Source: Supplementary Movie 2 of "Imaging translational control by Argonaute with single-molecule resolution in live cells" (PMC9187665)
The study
The authors build a reporter mRNA on which a chosen protein can be tethered, and follow single copies of it in living human U2OS cells to see how the silencing protein Argonaute2 (Ago2) affects translation.

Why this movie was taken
It is part of testing that the reporter works. One cell is filmed before and after adding puromycin, a translation inhibitor, at time 0. Left panel, merge: red, reporter mRNA (JF646 HaloTag-MCP on MS2 stem loops); green, Cy3 anti-FLAG Fab, which binds the FLAG-tagged reporter protein, so a green spot on an mRNA spot is read as translation; blue, tetherable Ago2 (λN-EGFP-Ago2), which binds BoxB stem loops in the mRNA. Right panel: the translation (Fab) channel alone, in grey. The finished reporter protein, KDM5B, is nuclear. Widefield microscope with inclined illumination; whole-cell stacks (0.5 µm steps), one every 10 s, from -50 s to about 30 min. Scale bar 10 µm.

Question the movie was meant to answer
How do the translation, mRNA and Ago2 signals behave over time when puromycin is added?

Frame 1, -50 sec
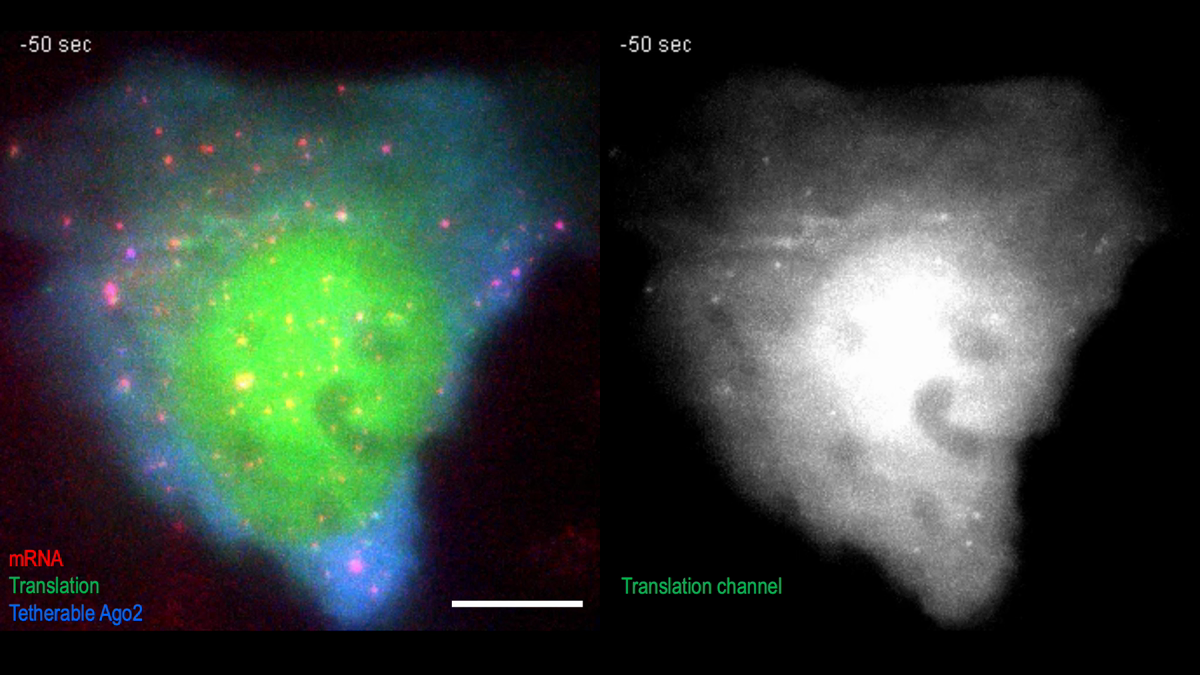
The system is a pool of single reporter mRNAs in a U2OS cell, some being translated and some carrying the silencing protein Ago2. MCP marks each mRNA through its MS2 stem loops. As ribosomes make the N-terminal FLAG tags, Fab binds the nascent chains, so a translating mRNA gains a Fab spot. Finished KDM5B leaves and enters the nucleus, taking Fab with it. λN-EGFP-Ago2 docks on the BoxB loops. Puromycin enters the ribosome like a charged tRNA and releases the unfinished chain, so Fab spots that are truly nascent protein should disperse while the mRNA remains.

Before the drug, the cell has evidently already made reporter protein: Fab fills the nucleus except for dark patches, probably nucleoli. About one in five of the cytoplasmic mRNAs carries a clear Fab spot, so most look untranslated. Ago2 and translation are not mutually exclusive: the bright mRNA just above the nucleus carries both, as if its silencing were incomplete. A few Fab puncta, including one beside the nucleus, have no mRNA partner and may not be translation. The larger mRNA–Ago2 bodies near the cell edge are probably clusters, perhaps P-bodies, though no P-body marker is shown. mRNA spots over the nucleus cannot be scored for translation, because nuclear Fab overlaps them; the largest, which also carries Ago2, could be a transcription site.

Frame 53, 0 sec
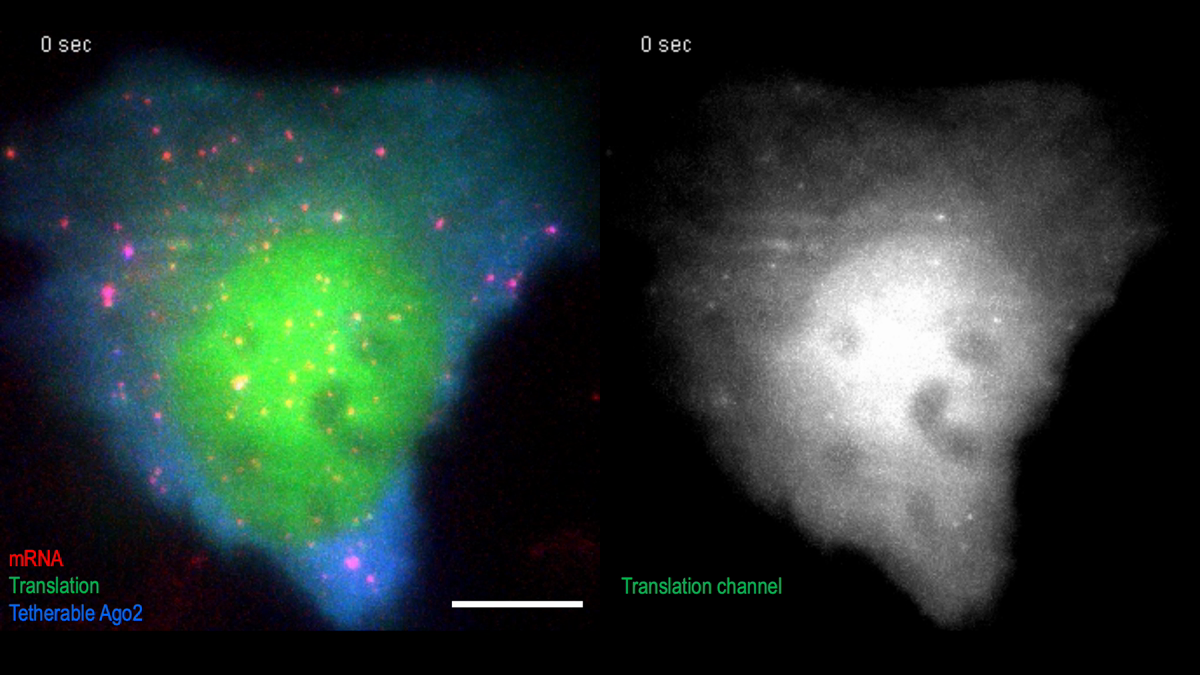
Up to the last frame before the drug, the reporter pool is in steady state. Several cytoplasmic Fab puncta, beside the nucleus and toward the narrow cell tip, recur from frame to frame for about 40 s. This suits polysomes: in related KDM5B reporters each ribosome takes minutes to finish, so the mRNA stays loaded with tagged nascent chains. The brightest mRNA–Ago2 bodies also keep their places near the cell edge, so Ago2 association looks stable on this timescale.

At time 0 the mRNA and Ago2 spots largely persist, while some Fab puncta, notably near the cell's side edges, fade or disappear. Puromycin could be starting to release nascent chains, but nuclear Fab dims in the same step, too abruptly for export or decay of finished KDM5B, so a focus or illumination change at drug addition may contribute. Puncta above the nucleus and near the tip remain, so translation is not yet clearly abolished.

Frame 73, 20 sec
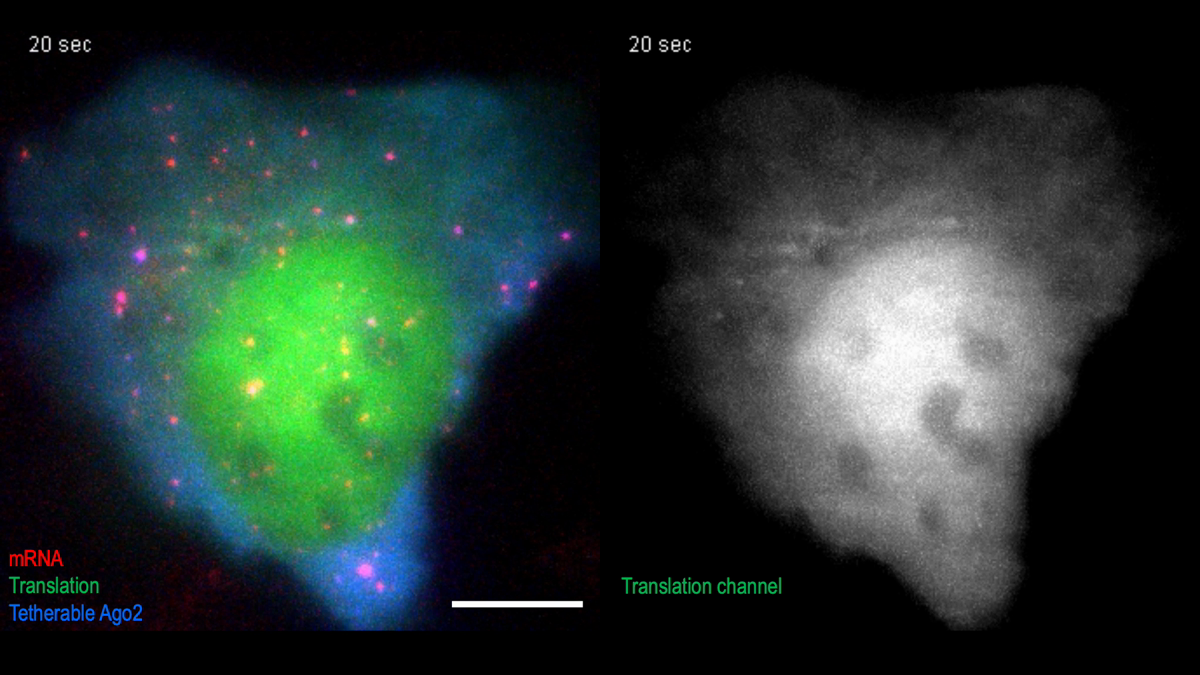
Puromycin is now probably emptying the polysomes. Fab-positive cytoplasmic mRNAs drop from about eleven before the drug to four at 10 s and three at 20 s, out of roughly fifty. The Fab punctum just above the nucleus is still clear at 10 s and has largely gone at 20 s; one beside the nucleus nearly vanishes by 10 s, and the one near the narrow tip is weak at 10 s and lost by 20 s. The mRNA above the nucleus remains as a bright spot, so it has lost its nascent chains rather than being destroyed. Ribosomes finishing KDM5B normally would take minutes (a published model uses about 350 s per transcript [PMC10267835]), so a loss this fast suits premature chain release; the freed chains, each with only a few Fabs, would disperse into the cytoplasmic haze.

The Fab channel is somewhat dimmer overall, but single mRNA spots are as bright as before, so loss of focus does not explain the vanished puncta. The mRNA above the nucleus already carried Ago2 while translated and keeps a similar amount, so emptying it neither recruits nor sheds Ago2. One Fab punctum beside the nucleus, which had no mRNA partner before the drug, persists, as do the elongated Fab streaks, so these are probably not translation sites.

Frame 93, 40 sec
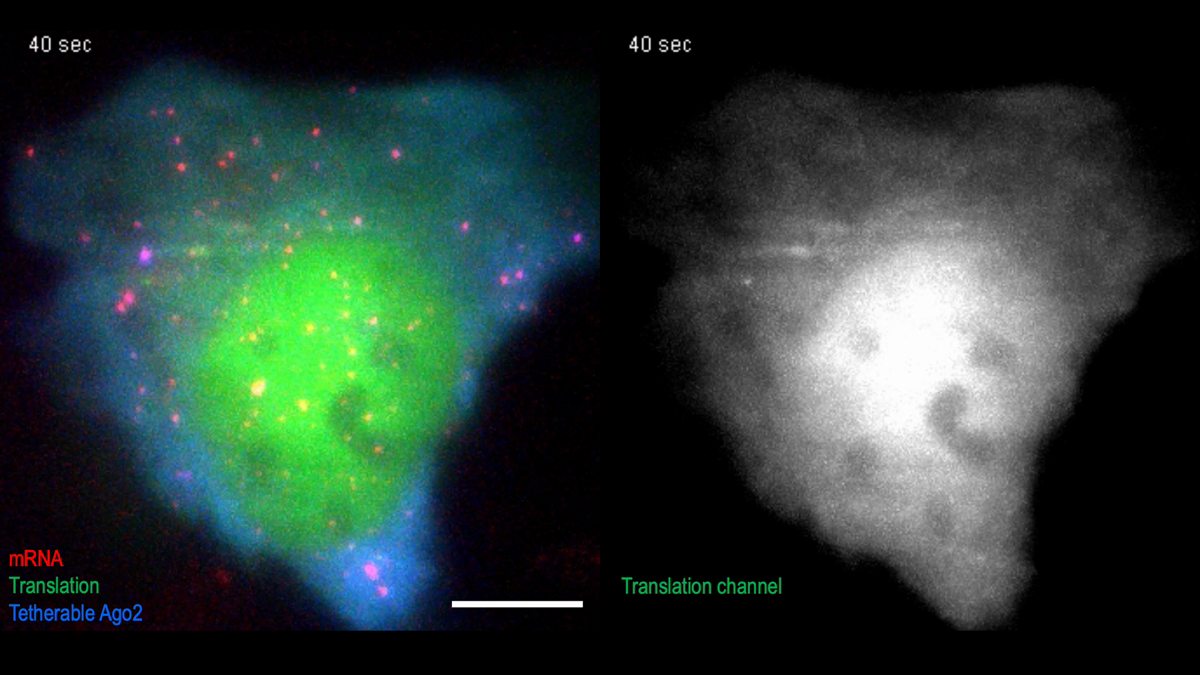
The polysomes stay empty: 40 s into puromycin, the cytoplasmic mRNAs persist in similar numbers without regaining Fab puncta, including the bright mRNA just above the nucleus, which still carries Ago2. Premature chain release therefore appears to have uncoupled nascent protein from intact mRNA, with no sign so far of rapid mRNA decay.

Nuclear Fab brightens over these 20 s, too fast for newly finished KDM5B to be made and imported. A focus or illumination change is likelier, since the nucleoli-like patches also change in sharpness. Because nuclear signal recovers while the puncta do not, dimming alone is a poor explanation for their loss.

The Fab punctum that stands out beside the nucleus, near the elongated streaks, is the one that had no mRNA partner before the drug; it has stayed in place through puromycin. A polysome should have emptied by now, so a Fab aggregate or a vesicle is likelier. The mRNA–Ago2 bodies near the cell edges and tip persist, so their Ago2 association probably does not depend on ongoing translation, at least on this timescale.

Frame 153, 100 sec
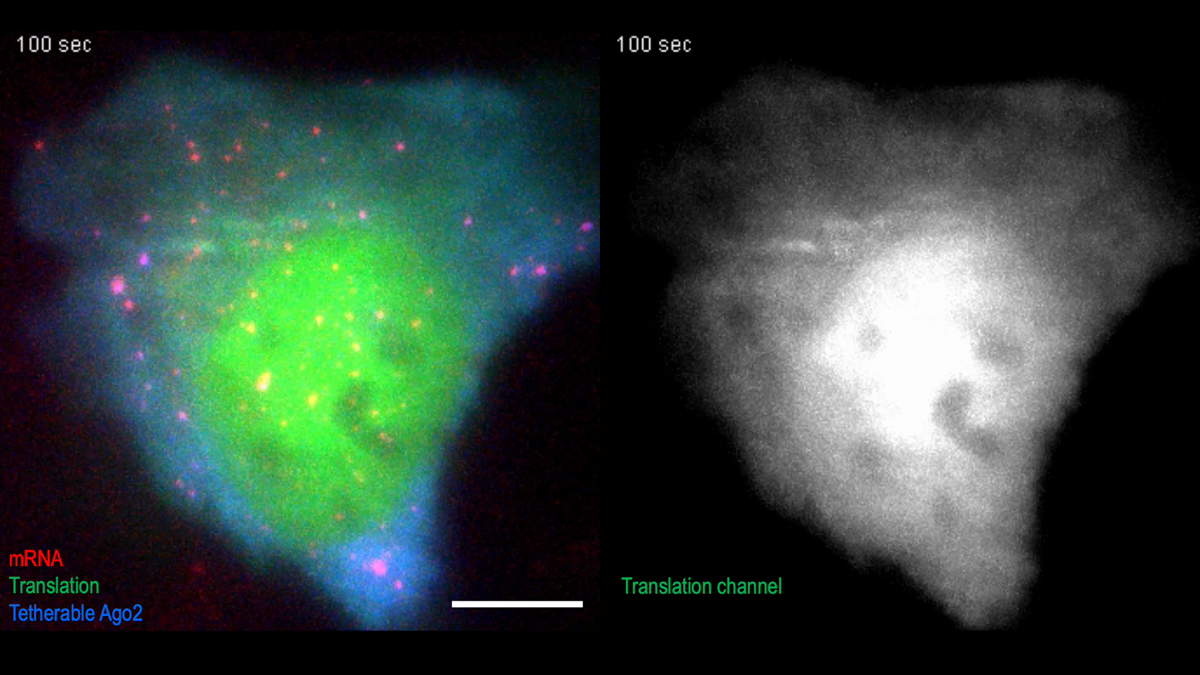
Translation stays shut down: from 80 s the cytoplasmic mRNAs carry almost no more Fab than the cytoplasm beside them, so ribosomes are probably not rebuilding a detectable load of tagged nascent chains. Puromycin does not block initiation directly, but any chain restarted would be released again while still short, which would keep the mRNAs dark. The lone Fab punctum beside the nucleus fades at 50 s but is seen again, more weakly, from 60 to 90 s in the same place and still without an mRNA. It outlasts the polysomes, so it is probably an aggregate or vesicle moving in and out of focus.

The mRNAs themselves persist in broadly similar numbers, and those in the upper cytoplasm change places between frames, as mobile mRNPs would. The elongated side-edge body now resolves into two mRNA particles. The smaller one had a Fab punctum beside it until about time 0 and has since lost it, so it was probably being translated while touching an Ago2-bearing neighbour. Ago2 on the mRNAs as a whole does not rise. Nuclear Fab returns to its level before the drug, consistent with long-lived finished KDM5B, and the perinuclear streaks persist, again unlike puromycin-sensitive nascent chains.

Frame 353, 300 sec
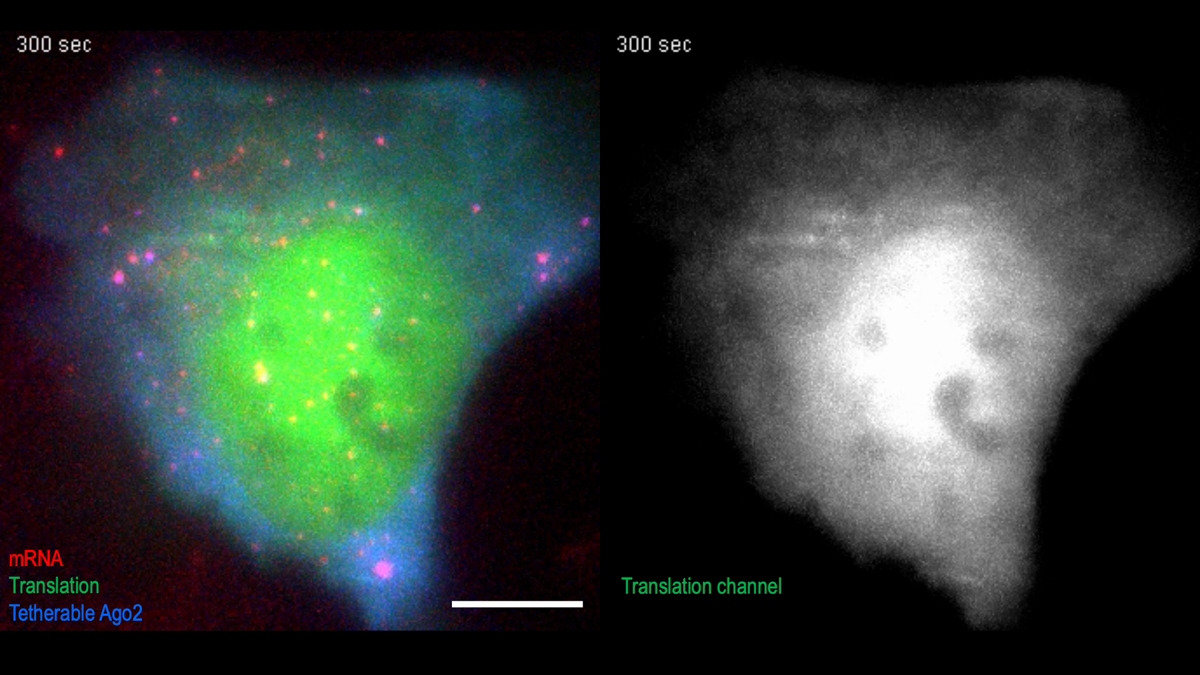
Translation remains off five minutes into puromycin: no cytoplasmic mRNA regains a clear, lasting Fab punctum, including the bright mRNA just above the nucleus, while the number of visible mRNAs is unchanged from before the drug, about 55. This strengthens the case for released nascent chains rather than destroyed messages. The Fab punctum without an mRNA beside the nucleus shows again at about 200–260 s, so it is not a product of translation resuming.

The mRNA–Ago2 bodies are now the more dynamic part of the system. In one side-edge group, the smaller mRNA particle swings within about 10 s, near 180 s, from one side of its larger neighbour to the other, and then lies between that body and an Ago2-rich one. In the opposite group, particles crowd together by about 200 s and are later resolved as two. At the tip, a large body with satellites becomes a rounder, more isolated spot, perhaps by fusion, though satellites leaving focus could look similar. Ago2 stays with these bodies, but does not visibly spread to other mRNAs.

Nuclear Fab stays strong, as expected of stable finished KDM5B. The perinuclear streaks persist, without consistent mRNA partners.

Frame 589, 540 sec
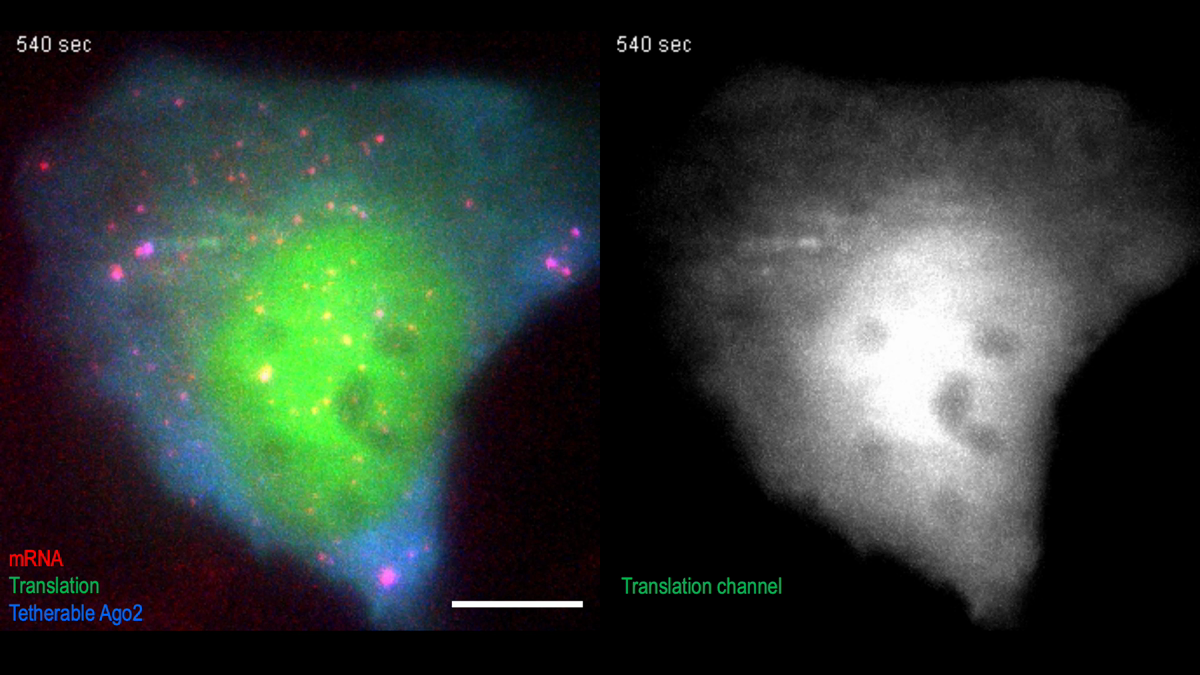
Translation remains shut off nine minutes into puromycin: no cytoplasmic mRNA regains a lasting Fab punctum, although many mRNAs persist and keep moving through the upper cytoplasm. Loss of nascent chains has therefore not led to wholesale mRNA loss. Nuclear Fab is still strong, with a dimming of about a tenth near 340 s, too sudden for protein decay and so probably focus or illumination. The Fab punctum beside the nucleus is seen in most frames from 340 to 540 s, usually without an mRNA, in the place where one lay before the drug. Lasting minutes in puromycin makes it unconvincing as translation and likelier an aggregate or vesicle.

The mRNA–Ago2 bodies keep rearranging. In one side-edge group, the mRNA particle that had moved between its neighbours touches the Ago2-rich body by 380 s, separates slightly, then stays against it from 450 s, perhaps docking. In the opposite group, two bodies repeatedly approach and part without merging, so proximity alone does not produce fusion. At the tip, small satellites are visible again around the main body, which weakens the earlier suggestion that they had fused. Ago2 still shows no spread to other mRNAs.

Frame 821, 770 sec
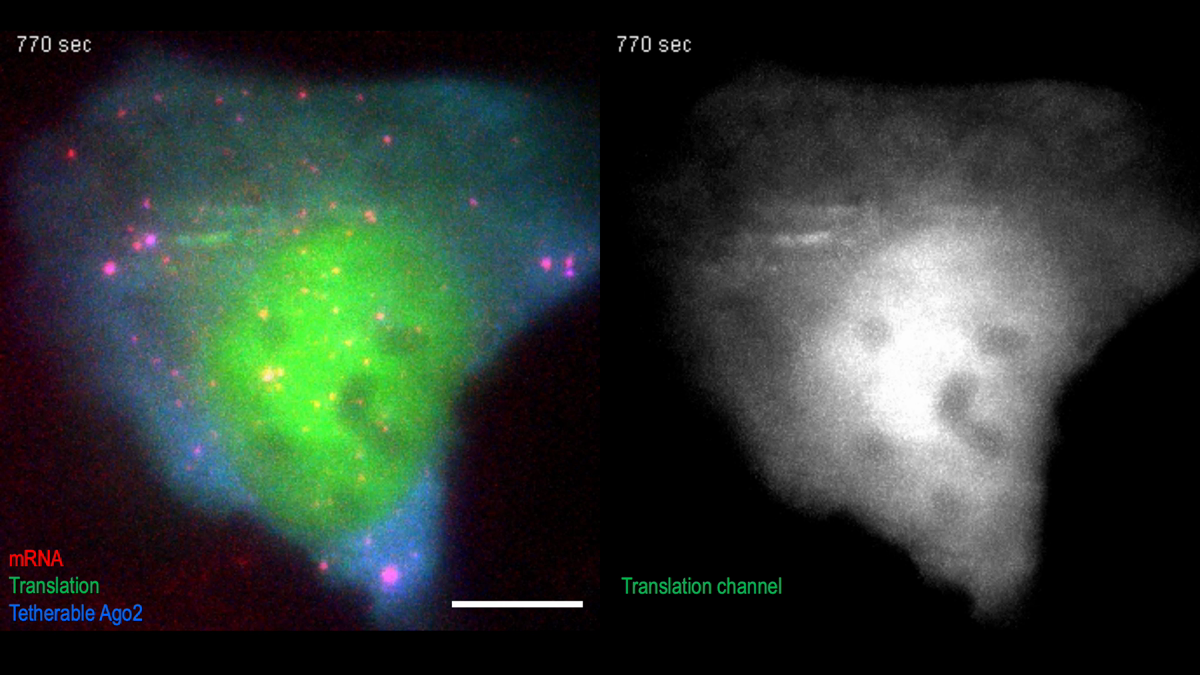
Translation remains blocked nearly 13 minutes into puromycin: no cytoplasmic mRNA regains a lasting Fab punctum. The perinuclear Fab streaks stay as parallel lines without matching mRNA spots, again unlike nascent chains; they also show faintly in the Ago2 channel, so the inclined illumination may help draw them. Nuclear Fab dims only modestly, which could be bleaching, focus or slow protein loss.

Many mRNAs persist, though fewer show in the middle of the upper cytoplasm and several now lie near the upper edge, so movement or focus could explain the thinning as well as decay. Over the nucleus, one or two small mRNA spots join the brightest one, which carries Ago2, from about 690 s. If this is a transcription site, they could be newly released transcripts, but passing mRNAs would look the same.

The mRNA–Ago2 bodies exchange neighbours. In one side-edge group, a particle leaves the large body and ends beside the outer particle. In the opposite group, the particle I thought might be docking separates again, so that contact was transient. An mRNA–Ago2 spot also becomes clearer near the lower side edge, through local Ago2 binding or movement into focus.

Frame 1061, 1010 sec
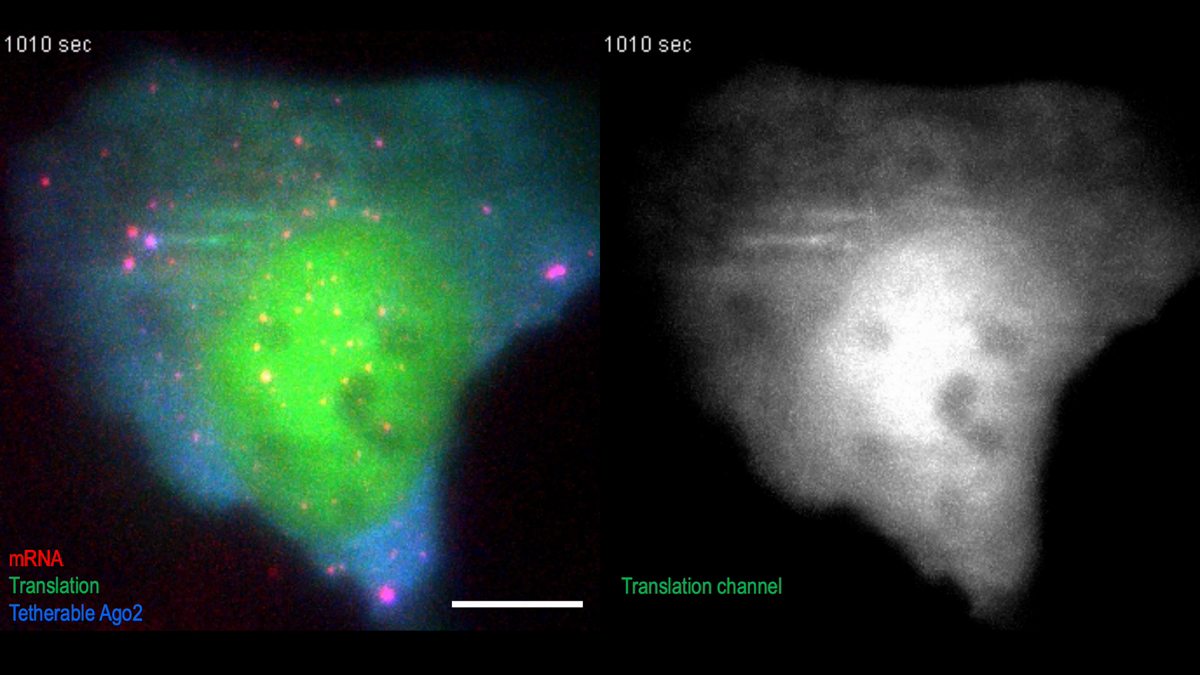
Puromycin is still holding translation off at nearly 17 minutes: no cytoplasmic mRNA regains a Fab punctum that moves with it, while many messages remain visible and mobile. The nearest thing to a return is beside the nucleus, where an mRNA lies next to the persistent Fab punctum from about 800 to 940 s and overlaps it around 810 s. For most of that time they sit about 0.4–0.7 µm apart, and the punctum was there long before, so this is probably a chance neighbour rather than a translating message. Nuclear Fab stays strong. The perinuclear streaks lengthen without matching mRNA; they run parallel and show faintly in the Ago2 channel too, so they may partly be bands from the inclined illumination.

The mRNA–Ago2 bodies draw together. In one side-edge group, three particles converge, look like one compact spot at 970 s, then form a touching doublet at 1010 s, so they have clustered without proven fusion. In the opposite group, the large outer body moves closer to its Ago2-rich neighbour, yet all three stay distinct. Such contacts suit P-body-like condensates, though confinement in thin cytoplasm could also bring particles together.

Over the nucleus, the small spots beside the brightest mRNA are gone by about 850 s, compatible with released or passing transcripts. The Ago2-positive spot at the lower side edge loses some Ago2 signal, so its association may be weak or its focus changing.

